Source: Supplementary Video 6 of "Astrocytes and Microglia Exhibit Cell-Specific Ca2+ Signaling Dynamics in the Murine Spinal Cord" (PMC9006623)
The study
The authors use two-photon microscopy to record spontaneous calcium signals in astrocytes and microglia of the mouse spinal cord, in acute slices and in living animals through a chronic window implanted after laminectomy.

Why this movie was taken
It is one of the in vivo recordings, labelled "Astroglia WM in vivo (d2)": astroglia in dorsal white matter two days after surgery, in an adult mouse under light isoflurane anaesthesia, with no stimulus applied. After tamoxifen, GFAP-CreERT2 switches on the cytosolic calcium indicator GCaMP3 in astroglia (brighter when calcium rises). Single panel, one field of view, in false colour; the colour scale is not explained but appears to run from dark blue (dim) through green to yellow-white (bright). The printed clock runs from 00:00 to 04:21 min over 125 frames, about 2.1 s apart if evenly spaced. Scale bar 20 µm.

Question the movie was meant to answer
What does spontaneous calcium activity in astroglia look like in the living spinal cord at this time after surgery, where does it occur, and how does it vary over time?

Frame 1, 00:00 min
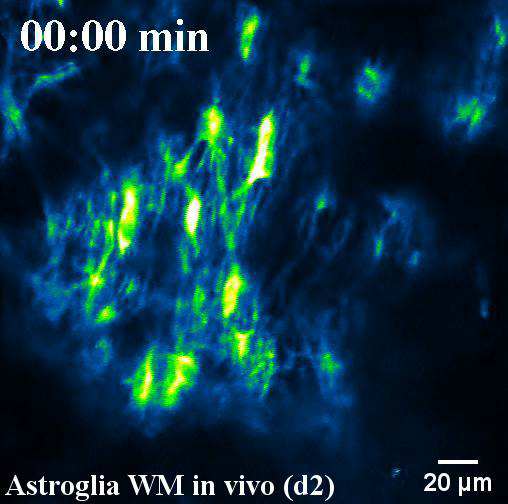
Astrocytes of the dorsal white matter send their processes between bundles of myelinated axons, which are unlabelled here and probably fill much of the dark space among them. Most cell bodies are stretched, roughly 20–30 µm long, and share one orientation with the fine processes around them, as expected for glia squeezed between parallel fibres, presumably along the cord's long axis.

Astrocytes do not fire action potentials. In other preparations, their cytosolic calcium rises mainly when transmitters such as ATP or noradrenaline drive IP3-dependent release from the endoplasmic reticulum, or when calcium enters across the membrane; small signals can stay within a process, while larger ones fill the cell. GCaMP3 reports those rises here without a stimulus, so the recording asks which compartments become active, how often, and whether neighbours act together. Surgery two days earlier may have raised activity through injury signals such as ATP, whereas isoflurane tends to dampen it.

At the start, several somata and a few process segments are far brighter than the faint mesh between them. These cells may be at high calcium, but thick somata also hold more indicator and expression varies between cells, so only change over time can identify active signalling.

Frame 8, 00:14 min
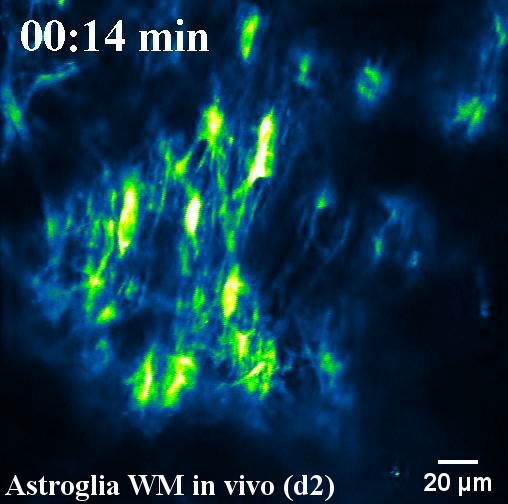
A single astrocyte territory raises its calcium while the rest of the network stays quiet. In the feathery tangle of processes beside the small wedge-shaped soma, GCaMP3 stays near its starting level until 00:12, then brightens within about one frame, roughly 2 s, across a patch about 20–30 µm long. The brightest part is a strand running obliquely to the main fibre axis, and fine branches around it also light up. The neighbouring somata hold their brightness and position, which argues against tissue movement or a focus shift.

A rise this fast and local probably reflects calcium release from the endoplasmic reticulum, perhaps amplified by calcium-sensitive IP3 receptors, although entry across the membrane is also possible. Whether it began in the processes or in a soma out of focus cannot be told yet.

The brightest somata have barely changed over 14 s, so their signal more likely reflects indicator content or a sustained calcium level than transients.

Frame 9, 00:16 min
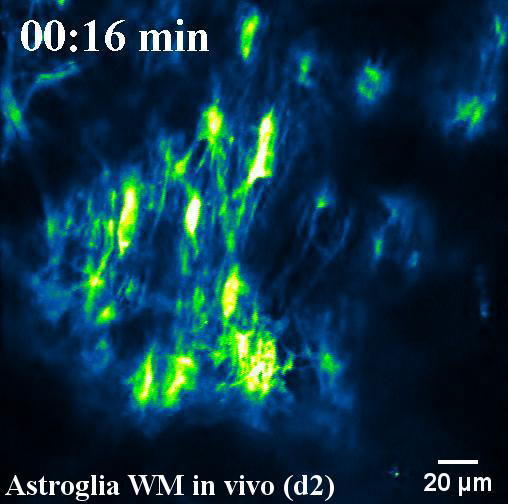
The calcium rise now fills most of this one astrocyte's arbor. In about 2 s, GCaMP3 in the core of the tangle climbs from a single bright strand to near the top of the scale, and fine branches light up on both sides, widening the active area to roughly 40 µm. Regenerative release from the endoplasmic reticulum, with calcium sensitising neighbouring IP3 receptors, could carry the signal outward. A near-simultaneous rise throughout the arbor would look similar, as thin branches hold little indicator and become visible later, so two frames cannot give a wave speed.

The wedge-shaped soma also brightens, one frame after the processes. If it belongs to this cell, the signal probably began in the processes and reached the soma second, though overlying branches could add to its brightness.

The paired somata nearby and the elongated soma above hold steady, so there is no sign yet of spread between cells through gap junctions or released ATP.

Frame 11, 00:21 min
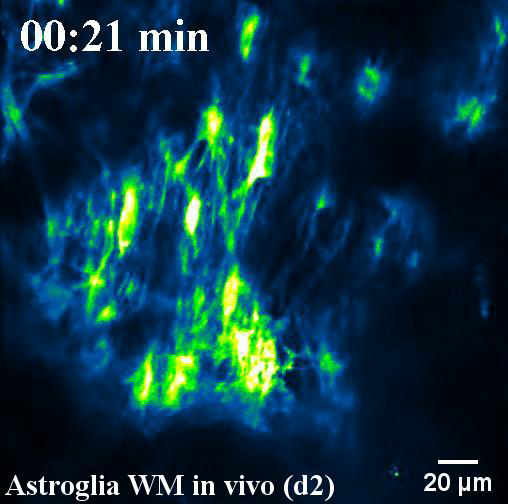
The calcium rise is now close to its peak and still spreading outward through the arbor. The wedge-shaped soma reaches the top of the scale, and the fine branches between it and the elongated soma above fill in, so the active territory now spans about 65 µm. The oblique strand that lit first peaked one frame earlier and has barely begun to dim. Branches reach half their own peak later the farther they lie from that strand, with a delay of about 5 s over 45 µm. Because each branch is compared with its own peak, the delay does not come merely from thin branches holding little indicator. It gives a front moving at roughly 8 µm/s, which a regenerative relay through IP3 receptors could produce, although diffusion of IP3 could contribute.

The soma follows the tangle by only about 2 s. This fits a start in the processes, but the soma lies within the path of the front and may simply be reached in turn.

The elongated soma changes little. The inner of the paired somata starts to brighten on the side of its lower end. Far branches of the active cell may overlie it, so spread between cells is neither shown nor excluded.

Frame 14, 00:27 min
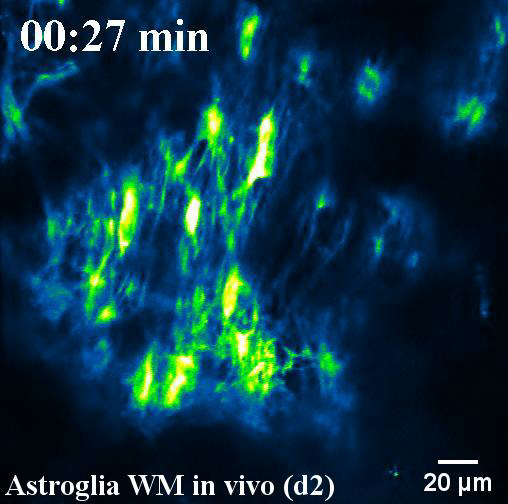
The active astrocyte is now clearing its calcium. GCaMP3 falls step by step through the tangle from 00:21 to 00:27, leaving scattered bright segments, with the oblique strand the strongest remnant. The wedge-shaped soma declines almost in step with the strand, both being near half of their rise at 00:27, so the soma shows little extra delay in clearing.

This fall over several seconds contrasts with the abrupt onset. GCaMP3 itself decays with a half-time of roughly a tenth of a second at 37 °C (from PMC4630588), so the slope probably reflects pumping into the endoplasmic reticulum and out across the membrane, perhaps against some continuing release.

The arbor's margins peak late. The lower end of the inner paired soma brightens to a maximum at about 00:25, and the far part of the thin side branches peaks at 00:27, together with a faint rise in the small soma they approach. These delays of 4–8 s fit the same outward-moving signal. Whether it has crossed into two neighbours or only filled this cell's own overlying branches cannot be told in one plane. The elongated and outer paired somata show no comparable transient.

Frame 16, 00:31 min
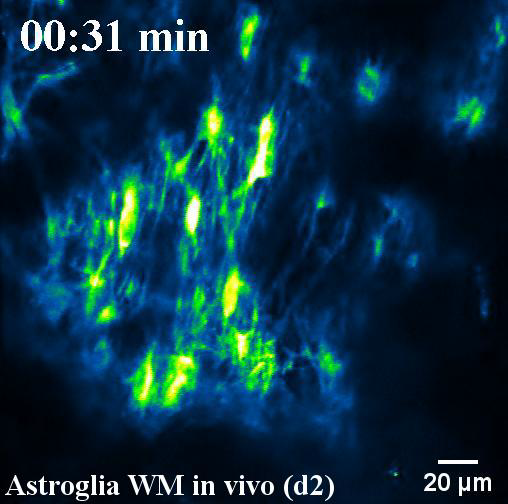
The astrocyte's calcium is nearing the end of its recovery, and the outlying branches are now clearing too. The side branches toward the small neighbouring soma are still traceable at 00:29 but mostly sink into the background by 00:31. Their far portion peaked later than the tangle and then lost its calcium within a few seconds, which fits a late, brief signal at the arbor's edge. The small soma they approach dims along with them after its faint rise. The two move together, so the soma may have shared the signal or may simply lie beneath the last branches.

The tangle has lost about three quarters of its rise, leaving the oblique strand and a few segments. The wedge-shaped soma recovers by a similar fraction but keeps a bright core, probably because its thick body holds more indicator.

Fine processes between the elongated and paired somata also dim, so the falling region spans roughly 60 µm. These could be far branches of the same cell or part of a neighbour's arbor. The inner paired soma is falling back from its own late peak, whereas the elongated soma shows no clear transient.

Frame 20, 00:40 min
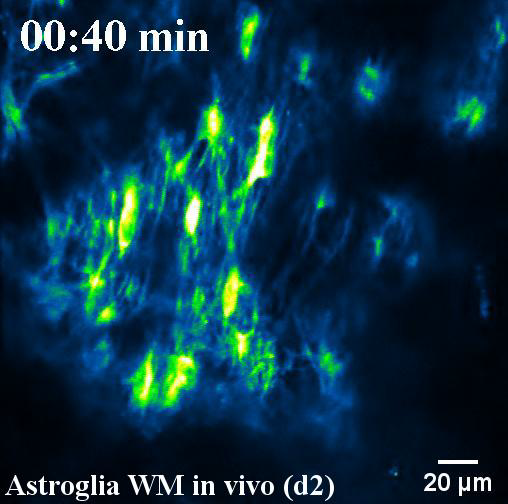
The active astrocyte returns to rest, and no second release follows. The remaining quarter of the rise in its tangle is lost by about 00:35–00:37, after which GCaMP3 is flat at its level from before the event. The oblique strand breaks into a few dim segments, and the bright core of the wedge-shaped soma shrinks a little further. The core of the event therefore rose within about 4 s, stayed above half of its height for about 13 s and was over in roughly 25 s.

So complete a return suggests that release stopped and pumps restored the resting level, with no lasting change in the cell. The lack of a rebound suggests either that the trigger has ended or that IP3 receptors and endoplasmic reticulum stores still need time to recover; the movie cannot separate these.

The inner paired soma and the small soma beyond the side branches have also returned to near their earlier levels. Their small rises peaked within 8 s of the first strand and lasted no longer than the main event. No neighbour produces a separate, full-sized transient, so any spread beyond this cell was weak.

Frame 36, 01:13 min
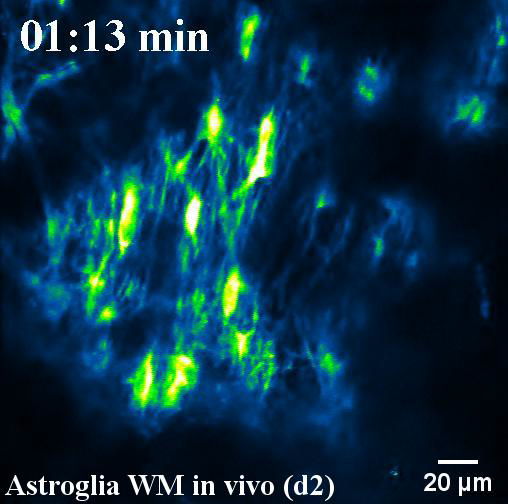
The astrocytes stay quiet for the next 33 s: no process or arbor shows a clear calcium transient between 00:40 and 01:13. In the cell that fired, GCaMP3 in the tangle and the wedge-shaped soma holds its recovered level. The segments and bright core that remain probably show resting signal rather than leftover release.

The silence outlasts the whole 25 s event. The trigger therefore did not promptly recur, or the cell has not yet become responsive again; refilling endoplasmic reticulum stores could contribute, but stores are not visible here.

One compact soma about 110 µm from the first event brightens slowly, to a maximum near 01:00–01:05, without any matching rise in its processes. The paired somata also creep upward, while a long neighbour of the compact soma slowly dims. Opposite, gradual changes like these fit a slow focus drift, although a weak somatic calcium rise in the compact cell cannot be excluded. Indicator content and cell thickness still probably set much of the somata's brightness. Light isoflurane may contribute to the sparse activity, but the movie has no awake comparison.

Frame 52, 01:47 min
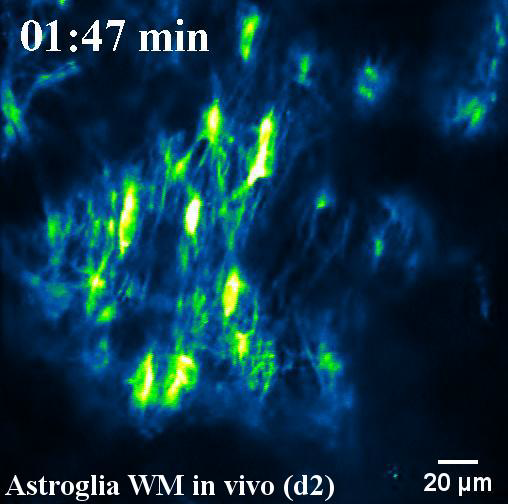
The astrocytes remain at rest: no soma or arbor shows a clear calcium transient between 01:13 and 01:47. The quiet period since the first event's recovery now exceeds a minute, more than twice that event's length. In the cell that fired, GCaMP3 in the tangle and wedge-shaped soma stays near its recovered level, with at most a slight further dimming of the soma's core.

A pause this long makes simple refilling of endoplasmic reticulum stores or recovery of IP3 receptors a less likely sole explanation, since in other cells these usually take seconds to tens of seconds. More probably, the local trigger, perhaps ATP or another transmitter, has not returned at sufficient strength. Surgery two days earlier has evidently not driven these cells into continuous or synchronised firing during this stretch, although brief signals in very thin processes could go undetected.

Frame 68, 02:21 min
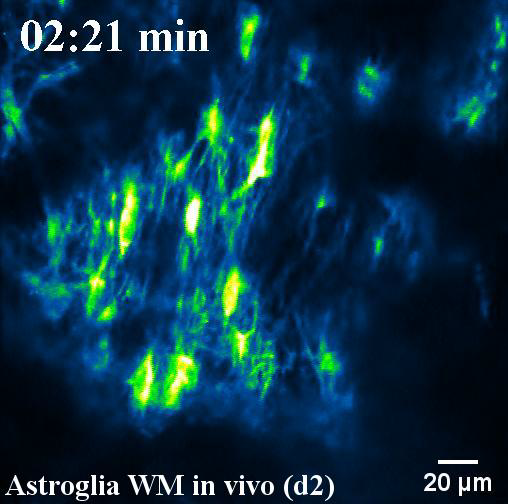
The astrocytes stay at rest for another 34 s, with no process or arbor showing a clear calcium transient between 01:47 and 02:21. GCaMP3 in the cell that fired remains at its recovered level. The compact soma about 110 µm away dims gradually until about 02:05–02:10 and then recovers slightly. The small soma beyond the side branches becomes brighter and stays so, and a broad cell at the lateral edge of the group slowly gains signal. None of these shows the fast rise and fall of the first event. Their mixed directions make a slow focus shift more likely than signalling, though slow somatic calcium changes are possible.

The astrocyte that fired has now been quiet for about 100 s since it recovered, so it shows no sign of regular oscillation on the scale of a minute or so. With one large event among roughly a dozen bright somata in over two minutes, activity in this patch of white matter is sparse and unsynchronised. In dorsal-horn astrocytes, transients in processes are also infrequent, about 0.5 per minute under anaesthesia against about 3 when awake and resting (PMC4853475). That pattern fits an occasional local trigger better than a signal reaching all cells at once, such as a surge of noradrenaline. One event is too few to give a reliable rate.

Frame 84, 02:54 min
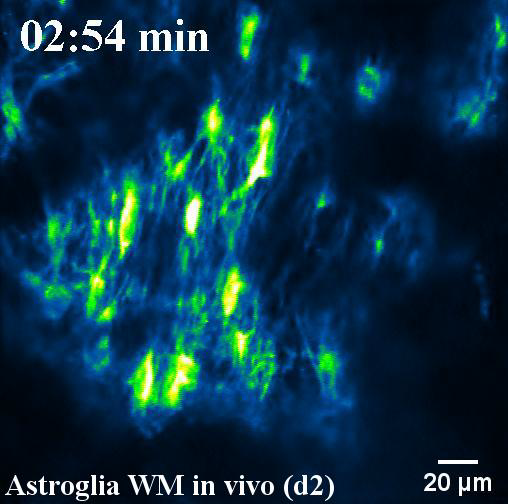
The astrocytes show no event on the scale of the first between 02:21 and 02:54. The cell that fired has now been quiet for over two minutes since its recovery, and no arbor lights up. The elongated soma above it brightens briefly in one spot about 5 µm across, at the shoulder where a short side process leaves, from roughly 02:25 to 02:45 with a maximum near 02:35. The rest of that soma stays level. This may be a small calcium signal at the base of the process, but a slight change in the cell's outline could look the same.

The broad cell at the edge of the labelled group, beside the small branched soma, continues to gain signal slowly, as it has since early in the recording. Nearby outlines change too, so a slow focus shift explains it as well as a gradual calcium rise.

One isolated rounded soma keeps a dim centre between two bright ends about 10 µm apart. That centre is probably its nucleus, since cytosolic GCaMP3 is largely kept out of it; it is not evidence of calcium signalling.

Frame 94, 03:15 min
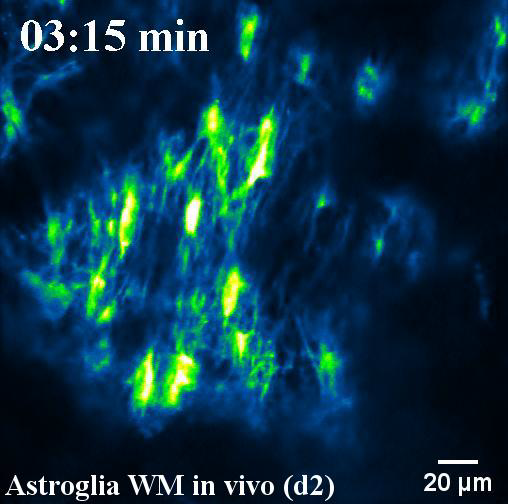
A second calcium rise begins after about two and a half minutes of quiet, this time in another astrocyte roughly 100 µm from the first. GCaMP3 in the process leading from a compact soma toward a brighter neighbour's branch starts to rise at 03:09 in a segment less than 10 µm long. By 03:11 it has brightened along about 30 µm, and by 03:15 along roughly 40 µm with some fine side branches. The part near the compact soma rises almost together, while the far end follows some 4 s later, so the signal spreads outward along the process at a few µm/s. Nearby somata and fibres keep their brightness and outline, so a focus shift is an unlikely cause.

The process's apparent parent soma changes little so far, so the signal may again begin in processes, perhaps where a transmitter acts locally and triggers release from the endoplasmic reticulum. Entry across the membrane remains possible. Whether it stays in this branch or later fills the cell cannot be told yet.

The neighbour's soma, near the far end of the branch, does not rise. The long delay and the quiet tissue between the two sites make this more likely an independent event than spread from the first.

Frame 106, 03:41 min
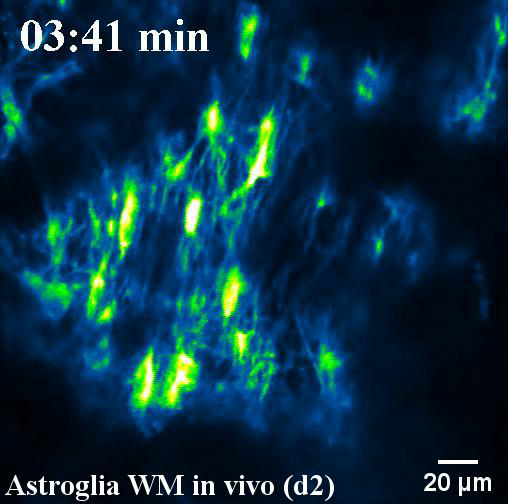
The second calcium rise stays within its process and nearby fine branches and decays there, without developing into a whole-cell event. GCaMP3 along the strand below the compact soma does not fade at once: it holds close to its peak until about 03:26, then falls within about 10 s, leaving only the resting strand by 03:36. It stays above half of its height for about 20 s, longer than the first event's 13 s, but it is weaker and covers only about 45 µm. The plateau suggests that release or entry continued for some time before pumps brought calcium down.

Late in the plateau, at 03:26–03:30, a separate thin strand about 10 µm nearer the neighbour also brightens for a frame or two. It had risen faintly with the main event, so it may be a side branch, although scan jitter adds to its look.

The compact soma shows no clear transient. Probably too little calcium was released to recruit enough IP3 receptors to carry the signal into the soma.

The neighbour's soma shows no rise, and the astrocyte that fired first remains at rest. Spontaneous activity here therefore takes at least two forms: an arbor-wide event that includes the probable soma, and one confined to processes.

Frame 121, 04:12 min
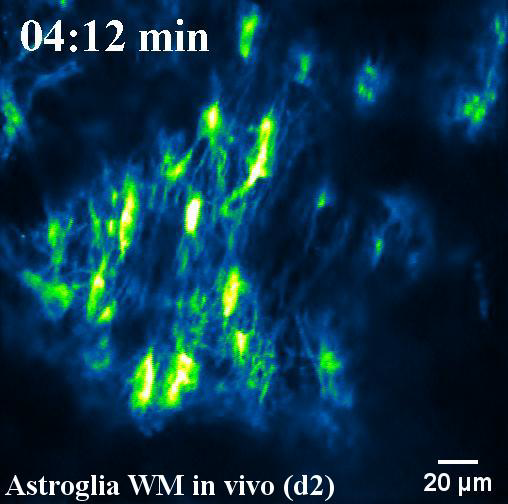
The two cells that fired remain at rest for the next 31 s, and no process or arbor in the main group shows a clear rise and fall in GCaMP3 between 03:41 and 04:12. The process that carried the second event stays near its recovered level, and its compact parent soma still shows no delayed response, which supports the view that this signal ended within the branch. The astrocyte that fired first has now been at rest for about three and a half minutes.

A different astrocyte, isolated at the edge of the field, brightens in its soma: first around 03:50–03:57, then, after a brief dip, more strongly from about 04:04. The fibres beside it do not rise with it. This could be a somatic calcium signal, but the soma's outline has shifted repeatedly and scanning movement roughens some edges at 04:12, so it remains uncertain. The broad cell at the lateral edge of the group also keeps brightening slowly.

Over more than four minutes, this patch has therefore produced two clear events, in different cells and about three minutes apart, without repetition. Occasional local triggers remain the likeliest explanation, although two events cannot give a firm rate, and the separate effects of surgery and isoflurane cannot be judged from this recording alone.

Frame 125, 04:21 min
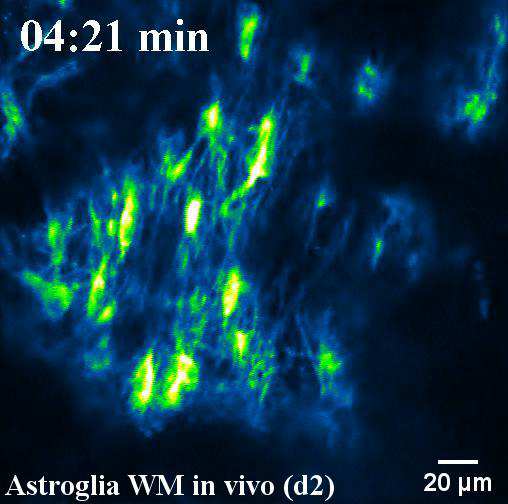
The two cells that fired end the recording at rest: the first arbor and the process that carried the second event both stay at their recovered levels between 04:12 and 04:21. The isolated soma at the edge of the field stays at its raised level and does not fall before the recording stops, so whether it is a transient cannot be decided. The fine mesh between the cell bodies changes no more than it varies between frames.

Over the full 4 min 21 s, one of the brightest somata stays nearly constant, others dim steadily and the paired somata brighten, all far more slowly than the observed events, each of which ended within about 30 s. Resting brightness is therefore a poor guide to which astrocytes are signalling. It probably reflects mostly indicator content, cell thickness and a slowly drifting focal plane, although slow changes in calcium remain possible. For most of these astrocytes, the movie shows no clear transient. Whether they would respond to a suitable trigger, or how active they are without isoflurane, it cannot show.

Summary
Astrocytes of the dorsal white matter extend long processes between unlabelled, presumably myelinated axons, and most show no clear transient during this recording. One astrocyte fires from about 00:12–00:14. GCaMP3 rises first along a strand in its feathery processes, then spreads outward at roughly 8 µm/s until about 65 µm of tissue is active. It peaks in the processes at 00:18 and in the adjacent wedge-shaped soma, probably its own, at 00:21. Margins peak as late as 00:25–00:27, including small rises over the inner paired soma and a small soma. The signal halves by about 00:27 and is back at rest by about 00:37. The fast rise suggests release from endoplasmic reticulum, amplified by IP3 receptors, and the slow fall suggests pumping, but neither mechanism is imaged. After about two and a half minutes without a comparable event, a process of another astrocyte, about 100 µm away, brightens from 03:09–03:11 over about 45 µm. It holds near its peak until 03:26 and is gone by 03:36, without a clear somatic response. Neither event repeats before 04:21. Several somata also brighten or dim slowly; focus drift probably contributes.

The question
Partly answered. Two days after surgery, clear spontaneous calcium events in these astrocytes are sparse, local and unsynchronised: two in 4 min 21 s. One fills most of an arbor and probably includes its soma (00:14–00:35; peak 00:18–00:21), while the other stays within processes (03:11–03:34; strong at 03:15). Both last about 25 s in all. A brief spot on the elongated soma near 02:35 and a late brightening of a soma at the edge of the field are possible further events. Single recordings from the same study labelled day 1 and day 7 look different: the day 1 field shows more and larger transients, increasing toward its end and recruiting several cells, while the day 7 field shows mainly two brief rises in one small cell. With one field each, this cannot establish a time course. Signals out of focus, in very fine processes or shorter than a frame could be missed, and the movie cannot separate the effects of surgery, isoflurane or time of recovery.

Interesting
First, the signal starts in processes and moves outward, reaching the wedge-shaped soma about 2 s later. Calcium release may start where processes meet axons or vessels. I am fairly confident of the outward order, but less sure that the soma belongs to that arbor. Faster volumetric imaging with sparse labelling could test this, and blocking or deleting IP3R2 could test the release mechanism.

Second, the inner paired soma and a small soma brighten slightly, 7–9 s after the first strand. The signal may have crossed weakly into neighbours, or far branches of the active cell may overlie them; I cannot choose between these. Sparse labelling in several colours, with gap junctions blocked or intact, could test it.

Third, the second event stays in processes. A release threshold may separate local from cell-wide signals. Confinement is fairly clear in this plane, but the threshold is a guess. Graded local IP3 uncaging, with the soma imaged, could test it.

Fourth, a broad cell at the lateral edge of the labelled group is faint at 00:00 and gains signal steadily until 04:21. This could be a slow calcium rise, perhaps a sustained response to injury, but focus drift is more likely because nearby outlines also change. A calcium-insensitive cytosolic reference and repeated z-stacks would separate the two.

